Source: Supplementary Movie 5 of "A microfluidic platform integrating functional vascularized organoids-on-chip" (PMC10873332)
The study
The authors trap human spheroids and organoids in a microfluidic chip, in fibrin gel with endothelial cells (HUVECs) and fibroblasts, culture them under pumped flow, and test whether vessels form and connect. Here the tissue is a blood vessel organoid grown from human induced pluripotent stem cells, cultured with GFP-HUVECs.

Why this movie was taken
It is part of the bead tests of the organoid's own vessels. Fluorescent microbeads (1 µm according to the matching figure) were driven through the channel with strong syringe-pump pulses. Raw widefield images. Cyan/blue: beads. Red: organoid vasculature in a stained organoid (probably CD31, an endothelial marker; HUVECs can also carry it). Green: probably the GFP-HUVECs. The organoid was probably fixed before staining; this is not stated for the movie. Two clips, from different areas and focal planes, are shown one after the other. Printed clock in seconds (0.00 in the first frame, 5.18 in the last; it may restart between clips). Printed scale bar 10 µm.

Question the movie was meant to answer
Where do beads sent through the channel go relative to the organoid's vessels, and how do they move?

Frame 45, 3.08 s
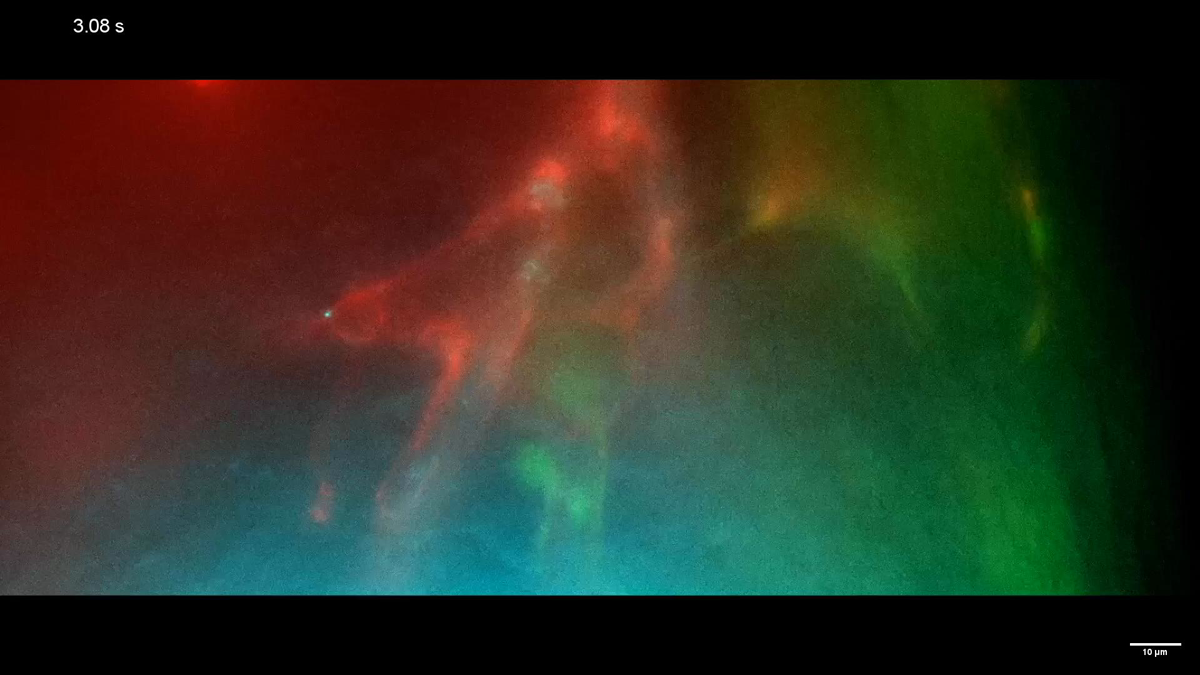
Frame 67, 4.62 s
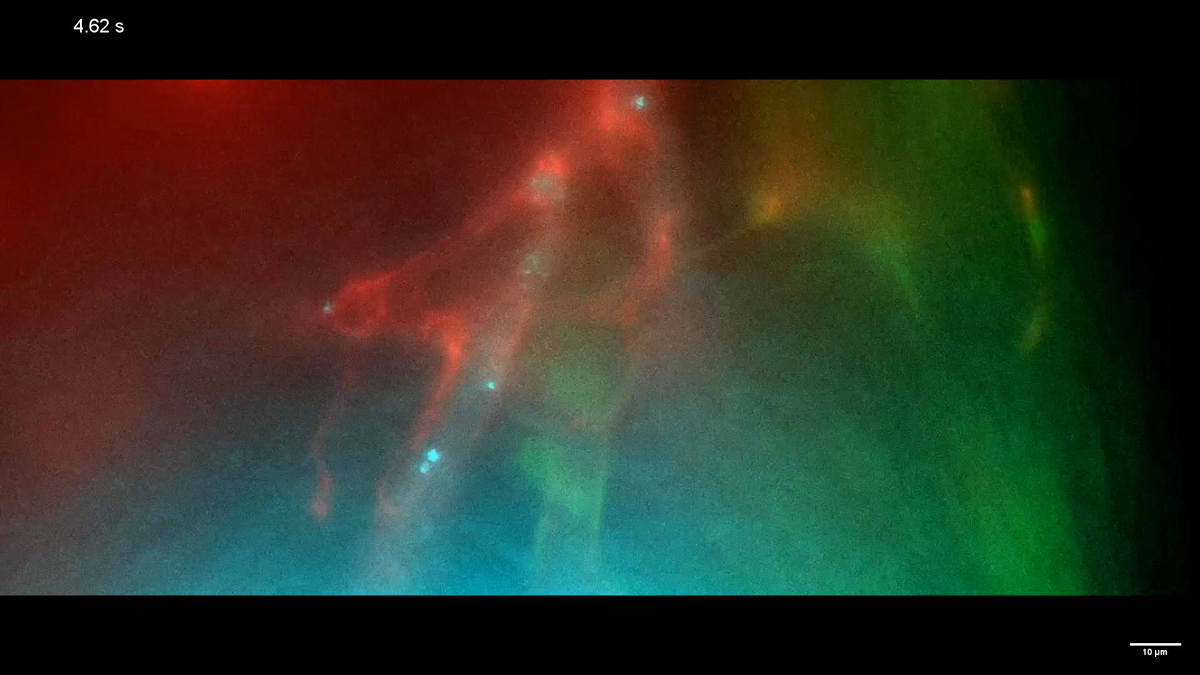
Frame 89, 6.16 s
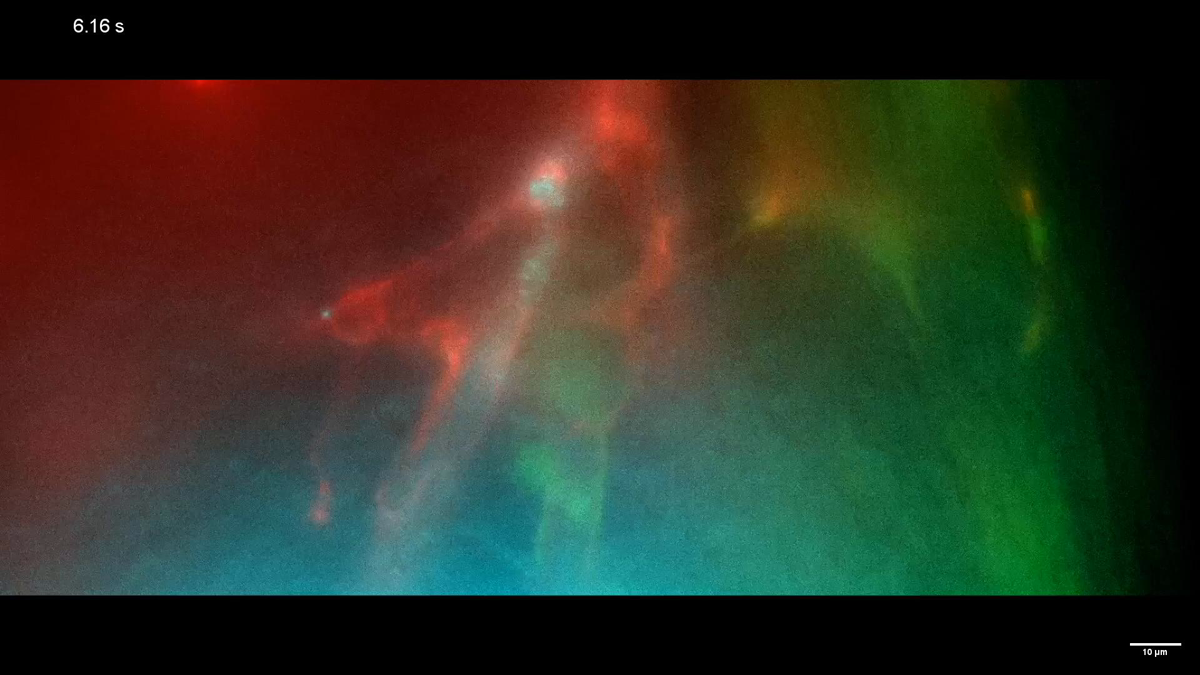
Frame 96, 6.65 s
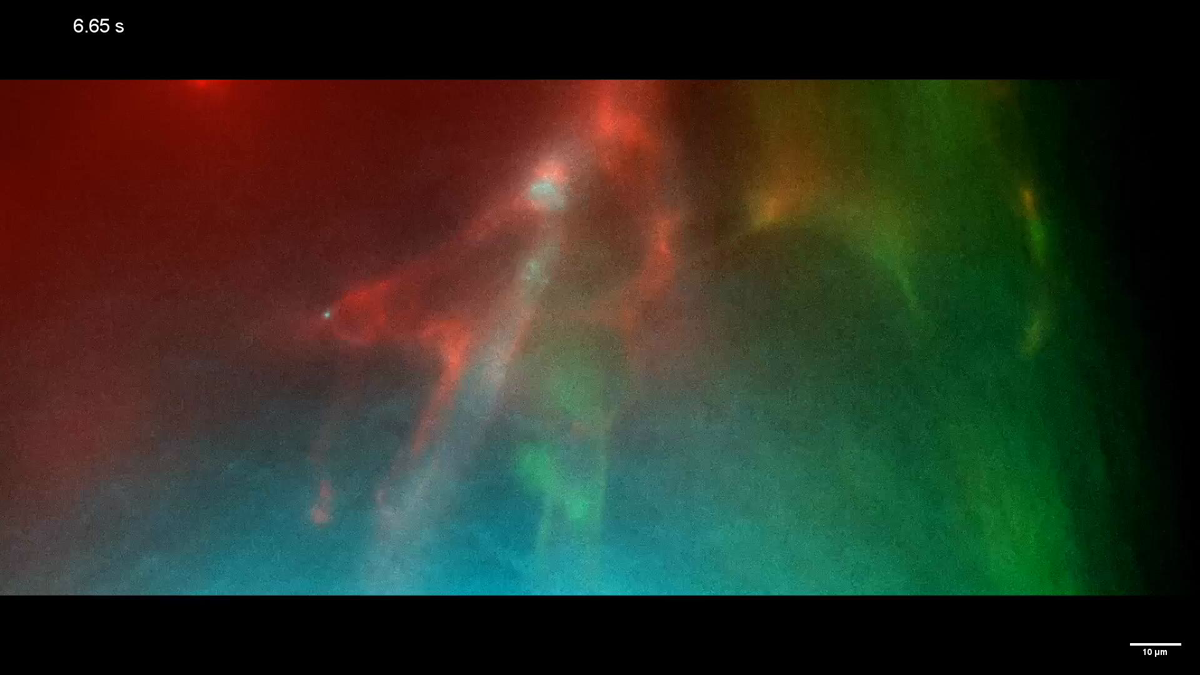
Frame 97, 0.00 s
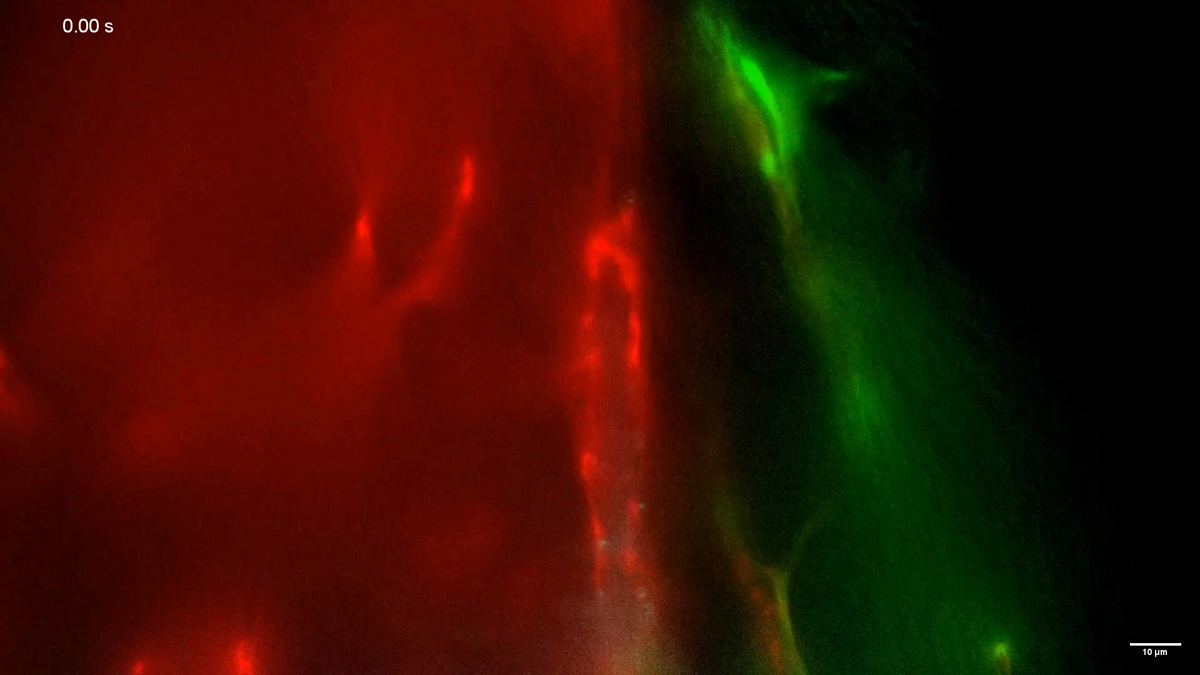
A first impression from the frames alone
Quiet-phase flow runs backward in one vessel and forward in another. In the frames, beads in the descending branch drift back 1-4 µm from 4.20 to 4.55 s after the endothelium has returned to rest. In the edge vessel, beads keep moving toward the arch at about 30 µm/s while the wall is still. Inference: compliant gel, tissue or tubing stores pressure and releases it. A vessel with a blocked outlet would drain backward, and one with an open outlet would keep flowing forward. The drift direction could therefore reveal which vessels are through-connected. The two clips are separate recordings, so pump state may differ.

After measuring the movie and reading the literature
Beads drift back between pulses in one branch
Beads in one vessel branch of an organoid slipped back clearly in 2 of 5 rests between pump pulses, and in the only rest with beads visible in two neighbouring branches one bead in the other branch crept forward, but nothing here shows which vessel is blocked.

What could not be tested comes first. No inlet pressure was recorded, the outlets were not mapped, and only one rest shows beads in two limbs at once. The link between drift direction and an open or blocked outlet is therefore untested, and some measurements go against it.

The backward drift itself is real. In the left limb of the first clip, 3 of 3 visible beads or clusters slide back 3.8, 2.9 and 1.2 µm in frames 61-66, while a bead lodged at the wall moves less than 0.2 µm and the endothelium is at rest until frame 66. In the second clip beads move toward the arch in 4 of 4 tracked rests, from about 80 down to 1 µm/s. The limb was called 'descending'; during pulses beads climb it.

The first reader compared two recordings. The first clip holds a better comparison: one faint, out-of-focus bead in the right limb moves forward at about 30 µm/s in frames 63-65 while left-limb beads move back. That is 1 bead in 1 of 1 usable rests, and it is near noise before frame 63.

One vessel does not keep one sign. Over five rests the left limb is clearly backward in 2, slightly in 1, almost still in 1, and slightly forward, further along, in 1. Beads there also advance roughly 60-70 µm net within frames 59-81, which a sealed vessel should not allow. Bead light does gather at the limb's upper end, but brightness was already rising there and below, so a restricted outlet is possible, not shown.

Fig. 5k stitches the two clips into one path, entering the left limb and leaving by the edge vessel. If that is right, the 'two vessels' are consecutive segments. The legend and reviewer reply attribute tissue motion to strong pump pulses; passages I read do not mention drift at rest. The Supplementary Information was not read.

The most likely explanation is ordinary: a compliant system relaxing unevenly between pulses. Compliance delay with syringe pumps is known, as is backflow in elastomer micropumps. Against pure relaxation, the longest forward track keeps a steady term of about 25 µm/s, and the backward steps do not clearly decay. What is left as new is one example of opposite drift in neighbouring limbs. Movies 3 and 4 lack pulsed rests and cannot repeat it; one bead in Movie 3 also stepped back slightly. Inlet pressure, many beads in both limbs and a depth map of the outlet would decide it.

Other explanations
1. Drift sign reports a blocked outlet in the left limb; about 0.15. For: bead light stays at the limb's upper end (apex blue mean about 70 in frame 65, about 118 in frames 88-95; lodged bead about 61-67). Against: the apex was already rising before (44 to 70) and the lane below also rose (82 to about 101), so part is haze. Beads advance roughly 60-70 µm net within frames 59-81 and give back at most about 4 µm per rest; a sealed elastic vessel should return what it took in. Only 2 of 5 rests are clearly backward. Fig. 5k draws this limb as the inlet of a through path. Partial obstruction, leak or a bend out of focus remains possible.
2. Pump suck-back or changing inlet pressure: about 0.3 as a contributor. For: size varies between rests. Against as sole cause: opposite signs in two limbs (1 rest, 1 bead), unless the limbs are fed differently.
3. Tissue recoil, stage drift or focus: <0.05; lodged bead and wall are still.
4. Brownian motion, tracking noise or sedimentation: <0.05; 3 of 3 beads agree in frames 61-66, others are still or opposite at other rests.
5. Different recordings or pump states explain clip 1 versus clip 2: likely contributes (about 0.5).

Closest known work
Nearest opened: PMC10673418 (passages): syringe-pump response time set by hydraulic resistance and compliance (RC circuit). Same physics; differs in being empty chips, no vessels, no sign difference between branches.
PMC8879040 (passages opened): pulsation and backflow in elastomer micropumps for organ chips. Same backflow problem; differs in coming from pump pins.
PMC10873332 (source, passages opened): same beads and pulses; no reversal described in passages read.
PMC7281095 (not opened, abstract): air compliance with a syringe pump.
PMC9270315 (not opened, abstract): a redundant connecting vessel can promote flow oscillations in models.
Left as new: one example (1 rest, 1 right-limb bead) of opposite rest-phase drift in neighbouring limbs of an organoid vessel. No paper found in a limited search used drift sign to tell open from blocked vessels.

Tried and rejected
Tissue or stage drift. The right limb as silent: one faint forward bead was found. A fixed sign per vessel: drift varies across 5 left-limb rests. Exact overlap of the two clips: not fixed. Automatic tracks 'clip2 b' and 'c' in a check lost the bead and were replaced by per-frame seeds in a check. A check returned nothing and was rerun as a check. Movies 3 and 4 lack pulsed rests and cannot test the claim. Not run: Movies 1 and 2, Supplementary Information PDF.

